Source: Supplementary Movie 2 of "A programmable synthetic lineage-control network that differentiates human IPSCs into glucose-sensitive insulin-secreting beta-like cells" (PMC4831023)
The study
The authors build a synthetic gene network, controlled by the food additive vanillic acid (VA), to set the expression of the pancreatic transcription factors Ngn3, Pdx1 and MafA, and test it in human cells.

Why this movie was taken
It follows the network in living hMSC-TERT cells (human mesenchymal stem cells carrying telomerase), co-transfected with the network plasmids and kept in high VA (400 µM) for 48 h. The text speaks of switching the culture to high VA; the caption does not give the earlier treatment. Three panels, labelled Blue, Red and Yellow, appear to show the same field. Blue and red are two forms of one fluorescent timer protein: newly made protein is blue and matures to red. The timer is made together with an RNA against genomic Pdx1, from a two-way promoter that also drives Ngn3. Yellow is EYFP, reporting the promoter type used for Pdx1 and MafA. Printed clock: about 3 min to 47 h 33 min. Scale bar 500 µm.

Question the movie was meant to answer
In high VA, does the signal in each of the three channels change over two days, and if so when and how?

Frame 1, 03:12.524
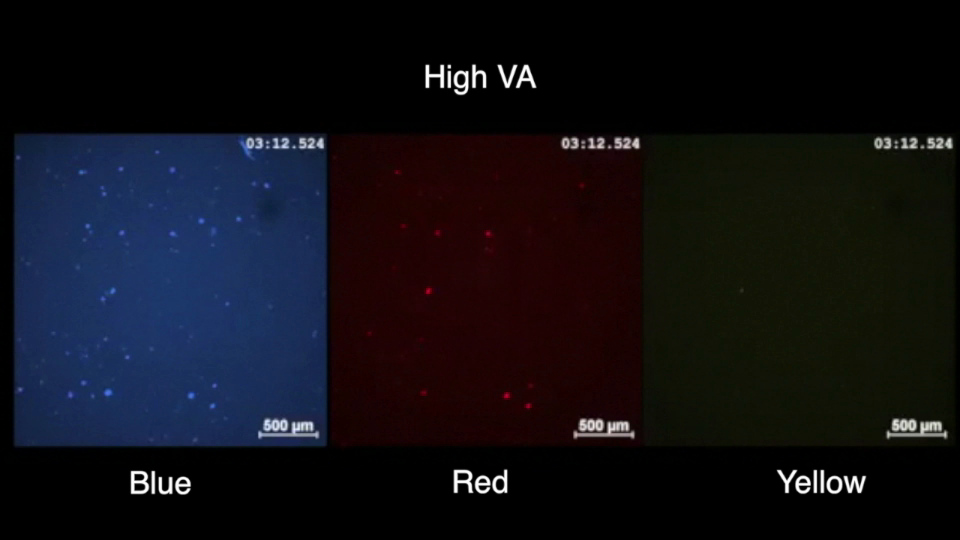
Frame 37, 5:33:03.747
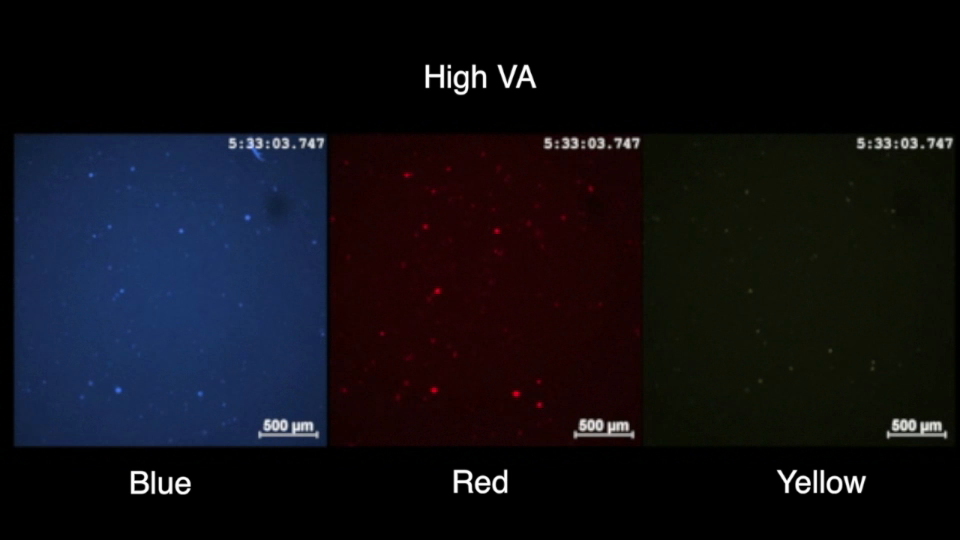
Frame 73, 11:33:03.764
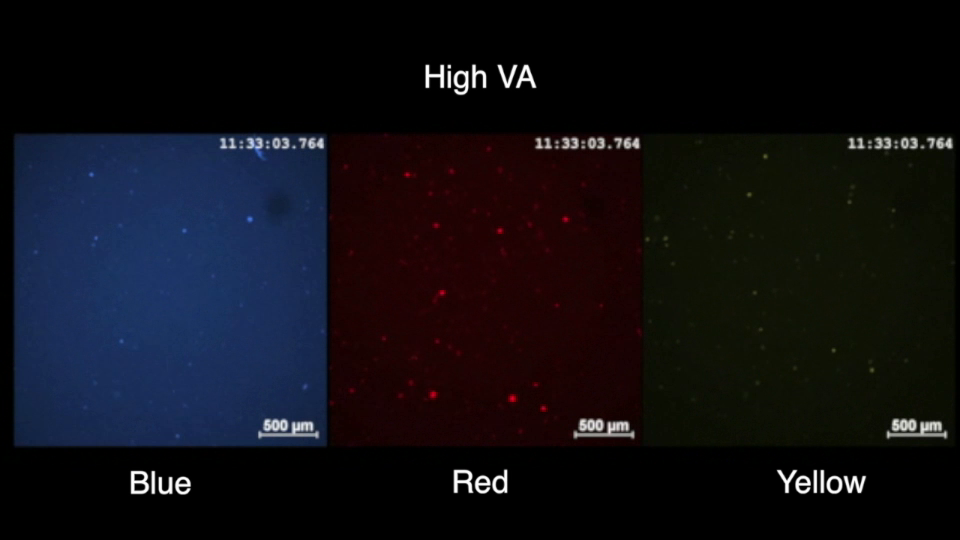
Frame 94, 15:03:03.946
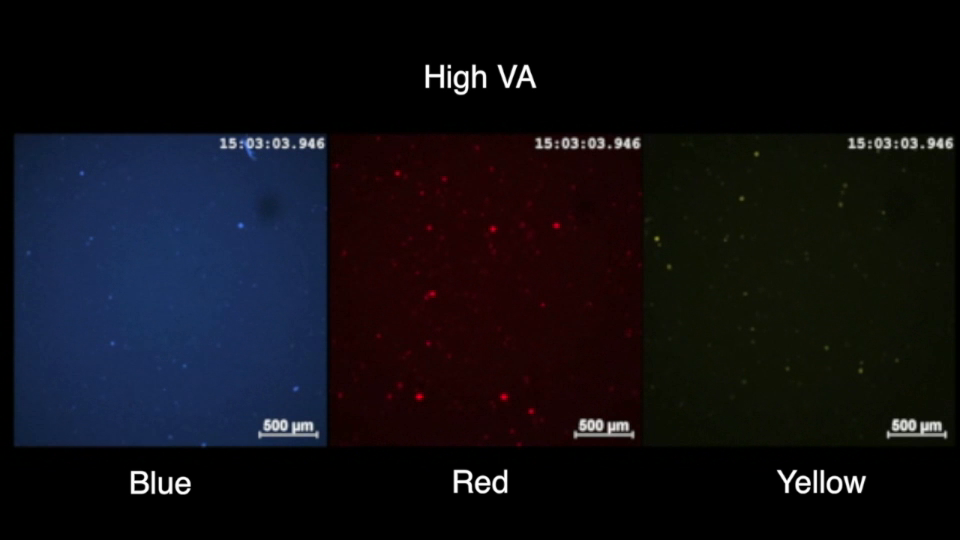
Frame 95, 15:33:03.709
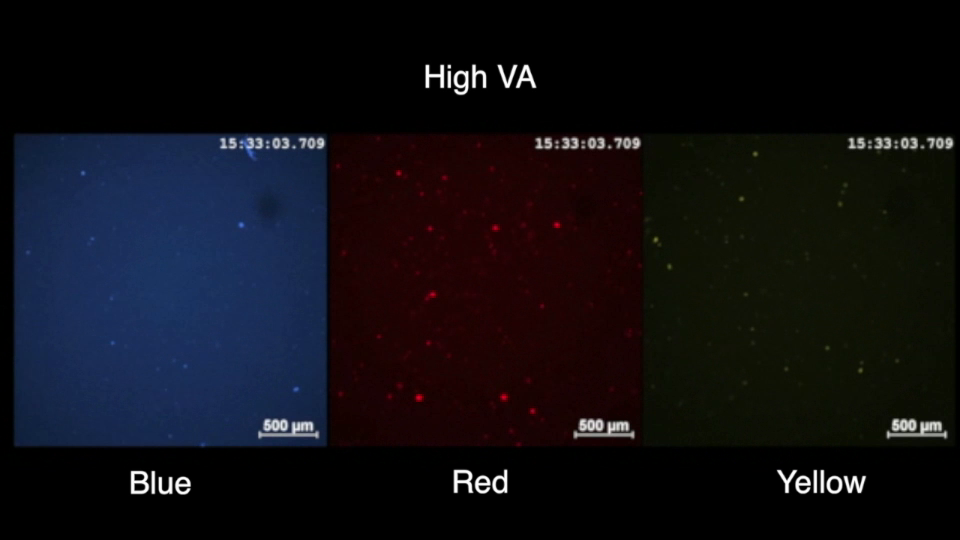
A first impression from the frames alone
Mature timer doubles in 2.5 h, faster than its own history seems to allow. Red timer summed over cells about doubles by 2.5 h, while blue is only about 15% lower at 1.5 h. The same field had been making timer for 59 h in medium VA. If red is stable and blue matures over several hours, 59 h of rising blue should have left a red pool that would take many hours to double, not 2.5 h. The movie's own late starter also shows slow maturation: blue from about 7 h, first red only near 15 h. Something may have accelerated conversion or unmasked red at the switch. Candidates are light-driven blue-to-red conversion, re-oxygenation of the medium (chromophore maturation needs oxygen), slower loss of red protein, or a focus or exposure change between movies. If maturation speed or red stability changes with the medium swap, the timer reports more than promoter activity.

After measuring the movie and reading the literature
Timer seems to redden faster after medium switch
In the first hours after the switch to high vanillic acid, most of the cells that could be followed gained red timer colour several times faster for their blue content than cells did before the switch, but the reported doubling is overstated because video compression hid faint red cells in the first frames, and the cause of the difference between the two recordings is untested.

What cannot be tested comes first: there is one switch, one field, no medium-change control and no raw data, so the cause of any change in timer colour is open.

The red rise is there but smaller than reported: 1.7-fold at 2.5 h, while blue falls 30%. Part of it is made by the video file. Red increases between frames carrying one printed time, and 26 faint cells begin as grey specks almost without colour, gaining red over frames 5-12. Eleven cells already red gain only 19%. Of eight cells followed across the switch, none doubles; the blue-rich, red-poor ones come nearest, at 1.96-fold. That is expected of young cells with small red pools.

Is red gained faster than before? In those eight cells the gain per unit blue is at least twice the earlier rate in 7 of 8 at 0-2.5 h, but in only 3 of 8 at 1-4 h. This went against my first reading, so I counted all stably tracked blue cells, leaving out the first two hours. Rates above 0.06 per hour occur in 7 of 103 cell-windows before the switch and 27 of 38 at 2-10 h after it. Among cells matched for low red/blue ratio the counts are 4/73 and 4/6, and at intermediate ratio 3/23 and 9/9. The windows are not all different cells. The difference is about 4-5-fold, and from 13 h it holds in only 4 of 11.

After the first hour red gain about equals blue loss, and the rate is near, or somewhat below, that expected from the timer's 4 h half-maximum. The high-VA movie therefore looks like normal maturation after shut-off; the earlier movie looks slow. Why is inference. A single gain step fits badly, since cells of equal red jump unequally at the join, but saturation of bright cells, a raised background and an unknown gap leave imaging causes likely. Low oxygen is possible: timers are kept immature by restricting it, and cultures can run short. Movie 1 shows no progressive slowing, which speaks against it.

The paper describes blue turning red and gives no rate; Figures 1-3 hold no timer traces. The nearest paper, PMC8952768, gives the timer's speed and sensitivity to light and oxygen; only the before/after difference in this field is left as new. A modest caution about reading timer movies.

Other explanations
1. Compression only (0.2). For; only 3 of 8 tracked cells stay at least 2-fold faster at 1-4 h. Against: 27 of 38 cell-windows at 2-10 h against 7 of 103, all starting after the step.
2. One red gain or exposure step between movies (0.15 alone). For: red background 16 to 31, blue 71 to 92 at the join (though Movie 1 also began at 25 and 74, and yellow hardly changed). A 4-5-fold slope difference is nearer to a combined gain/display effect than tenfold was. Against: the jump is not uniform; R 741 and 803 go to 987 and 1656, the bluer cell gaining more; several very red cells do not jump. Those may be saturated (red peak 165-170), which weakens this objection.
3. Red lost faster in Movie 1 by bleaching or turnover (0.15). For: -5.5 to -0.5 h fit gives a small negative red term (-0.010, CI -0.040 to 0). Against: -11 to -0.5 h fit gives none (0.004, CI -0.006 to 0.015); and Movie 2 fits show MORE apparent loss (-0.10 to -0.12 per h), perhaps saturation.
4. Violet conversion (0.1). For: known for mCherry-derived timers. Against: blue of tracked cells does not rise at the join; no dose record.
5. Re-oxygenation (0.12). For: oxygen restriction is used to hold timers immature; cultured cells can be hypoxic. Against: Movie 1 is low from 16 h on, not progressively. One late cell still gains about 0.08 per h at 13-20 h, but only 4 of 11 late cell-windows exceed 0.06, so a fading burst is not excluded. No oxygen data.
6. An unrecorded gap at the join with maturation continuing (0.5, partial). For: jump scales with blue (0.27, CI 0.08-0.35, n=12, R2 0.54). Against: a fixed red gain fits the 12 cells better (R2 0.88 for red level, a different fit target); 4 of 12 faint cells fall, as compression would cause.

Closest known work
Nearest: PMC8952768 (opened). Same: Medium-FT times, oxygen restriction before maturation assays, violet conversion of mCherry-derived timers. Left as new: an apparent change in red gain per blue across a medium switch in one field.
PMC9963904 (opened): timers expressed under oxygen restriction; violet and cyan light convert some. Differs: no shut-off or switch.
PMC11148168 (opened): cultured cells can be hypoxic. Differs: no timer.
PMC4831023 (opened): source; qualitative blue-to-red only.
PMC4043113, PMC4725204 (not opened; abstracts): general timer use and modelling. Searches covered titles and abstracts only.

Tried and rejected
My first draft claimed a tenfold change and a 5-20-fold rise in all but very red cells. The per-cell list gives 1.1- to 19-fold at 0-2.5 h, and only 3 of 8 at least 2-fold at 1-4 h, so the claim is now 4-5-fold from the matched census. Claim that the fast state lasts is dropped (4 of 11 late windows). Automatic time-stamp detection failed; a check returned nothing; an early Movie 1 crop lost its top third. Two early windows of Movie 2 and two of Movie 1 gave no stably tracked cells, owing to field jumps. Per-cell tracks fail at a field excursion near 12-13 h. The fall of red at the join (34.7k to 25.8k) may be lost cells and hidden faint red. Focus: red-panel texture is unchanged over frames 1-11 and steps only at 12.

